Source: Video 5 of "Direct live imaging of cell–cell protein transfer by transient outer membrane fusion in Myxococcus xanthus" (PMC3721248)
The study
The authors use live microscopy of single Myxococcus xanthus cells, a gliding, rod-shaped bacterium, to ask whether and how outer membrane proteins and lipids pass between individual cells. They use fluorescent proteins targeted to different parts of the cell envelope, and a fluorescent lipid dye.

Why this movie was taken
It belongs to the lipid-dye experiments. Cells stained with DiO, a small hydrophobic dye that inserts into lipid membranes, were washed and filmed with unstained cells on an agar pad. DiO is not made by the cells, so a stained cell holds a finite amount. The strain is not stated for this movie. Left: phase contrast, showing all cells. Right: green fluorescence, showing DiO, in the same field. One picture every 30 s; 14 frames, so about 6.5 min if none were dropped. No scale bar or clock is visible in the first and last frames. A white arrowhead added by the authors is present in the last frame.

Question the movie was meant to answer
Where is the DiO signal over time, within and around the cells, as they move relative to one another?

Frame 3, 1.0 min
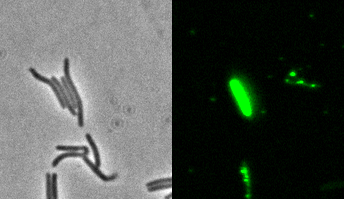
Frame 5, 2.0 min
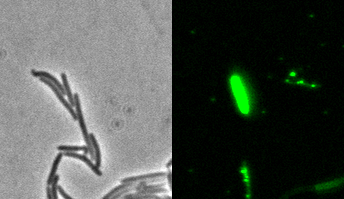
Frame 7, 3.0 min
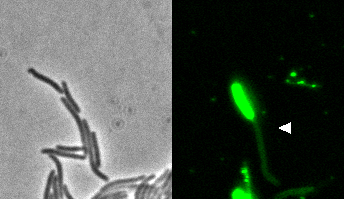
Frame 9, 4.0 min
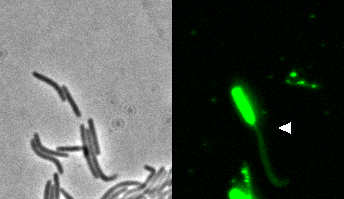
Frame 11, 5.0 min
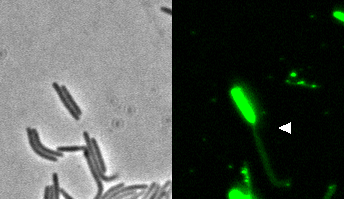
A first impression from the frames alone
Dye enters in one abrupt, limited dose after minutes of dark contact. Seen: no dye is detectable beyond the donor's glare through 2.0 min of contact. A strong gradient along the neighbour appears at 2.5 min, a dimmer and more even signal at 3.0 min, and little change afterwards. The part near the donor dims as the far end fills. Inference: a discrete opening formed within one 30 s interval and may have closed or narrowed soon after, giving a quantum of lipid followed by redistribution. If total recipient dye is already the same at 2.5 and 3.0 min, entry lasted less than about a minute.

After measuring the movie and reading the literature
Dye pours in suddenly, then slows sharply
In one pair of bacteria, a neighbour stayed dark through about two minutes of touching a dye-loaded cell, then took up most of its dye within about half a minute as it slid off the donor's end, and gained little more although a thin dye-stained thread still joined the two.

What could not be tested comes first. This is one event in one movie at 30 s sampling; the donor is saturated, imaging at 1 s cannot be done, and no control movie exists. The whole pattern repeats in 0 of 4 other movies opened.

A gliding, unstained Myxococcus cell lies along a brightly stained donor and slides down past it. Phase tracking and the authors' outlines in Fig. 4C agree on the recipient. Through 2.0 min its exposed part is at background (4.2-5.0 against 3.9). At 2.5 min, with its rear pole at the donor's tip, it has a steep gradient, 445 to 44 units per pixel. At 3.0 min it is almost even at 287, and it stays between 260 and 291 to the end. The seen part of the first reader's note is right.

The inference is only partly supported. The visible total rises from 10.1k to 16.8k between 2.5 and 3.0 min, but the brightest end is hidden at 2.5 min. Diffusion fits allow the 2.5 min total to be 57-100% of that at 3.0 min. They put opening 3-25 s before the 2.5 min frame and the end of the main supply within 10 s after it; 30 s or more fits badly. The later supply is at least about 30 times weaker in accepted fits. It need not be zero: debris suggests bleaching near 1.8% per frame, the stalk nearly 5%, and at 5% the recipient is still gaining slowly.

Equilibration does not explain the plateau, because the donor remains far brighter. A thread still joins the cells in frames 9-11, which argues against clean closure. The simplest account is a junction drawn into a poorly conducting tube as the cells part. That cause is inferred from timing alone.

Other examples mostly count against a general rule. In Video 1 the protein signal rises gradually after a lag (Fig. 2-supp 1B). In Fig. 2D onset is sudden but donor and recipient converge. In Video 6 the recipient keeps gaining through a tube (Fig. 4E). Fig. 2-supp 1D already shows a first contact without transfer.

The source paper shows this event in Fig. 4C and explains it as fusion followed by a tube, but does not plot its timing. Later papers I opened show TraA clusters tied to contact and single lipoproteins crossing between cells, without dye doses in the passages read. What is left as new is a timing estimate for one pair.

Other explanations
1) Steady wide opening with plateau by equilibration with the donor. Against: donor stays saturated (250+, halo 83 at 10 px) while recipient peaks near 65. 0.03.
2) Slow influx before 2.5 min masked by glare. Against: about 35 px of recipient at background in frame 5, while dye evens out in 30 s afterwards. 0.05.
3) Spontaneous quantal opening and resealing (first reader). Abrupt onset fits; full closure is opposed by the thread in frames 9-11 and by a possible later gain. A thread does not prove open continuity. 0.25.
4) Slow trickle through the tube, hidden by bleaching. Fits Video 6 and 3.5-5% bleaching. 0.5, an addition rather than an alternative.
5) Display change, drift or splice. Background and small spots steady, no duplicates. 0.02.
6) Dye lies on a tube beside an unstained cell. Against: about 6.5 px wide, cell-shaped and moving with it; neighbouring strips 3-8 levels, with one box at 16.7 that overlaps the recipient's edge. 0.03.

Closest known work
Nearest: PMC3721248 (source, opened). Same event, same fusion-then-tube explanation, lag and contact without transfer already shown. Left as new: only the measured estimate, in one pair, that supply fell at least about 30-fold within seconds to 10 s of the 2.5 min frame while a thread remained.
PMC12045341 (passages opened): single lipoproteins cross between cells, D 0.21 um2/s; no opening time or dye dose in the passages read.
PMC6626042 (passages opened): TraA foci form within 30 s of contact and vanish on separation; no dye kinetics in the passages read.
PMC3325183 (passages opened): TraAB needed for exchange; the searched words gave no single-cell dye kinetics.
PMC3820747, PMC4158809: search hits, not opened.

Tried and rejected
Wrong recipient (track agrees with Fig. 4C). Display change and duplicates (not found in main movie). Donor loss (saturated, not measurable). Dating with the paper's D of 8.1 um2/s (no pixel size established; cell-length units used instead). First simulation returned nothing, replaced by an analytic solution, then widened to bleaching 0-5% and more pole positions, which loosened the f6 share from 0.74-1.0 to 0.57-1.00 and the end of supply from 5 to 10 s. My earlier claim that Video 1 repeats the sudden onset was tested and failed. Totals from frames 12-14 not used (recipient partly hidden); their local means are.

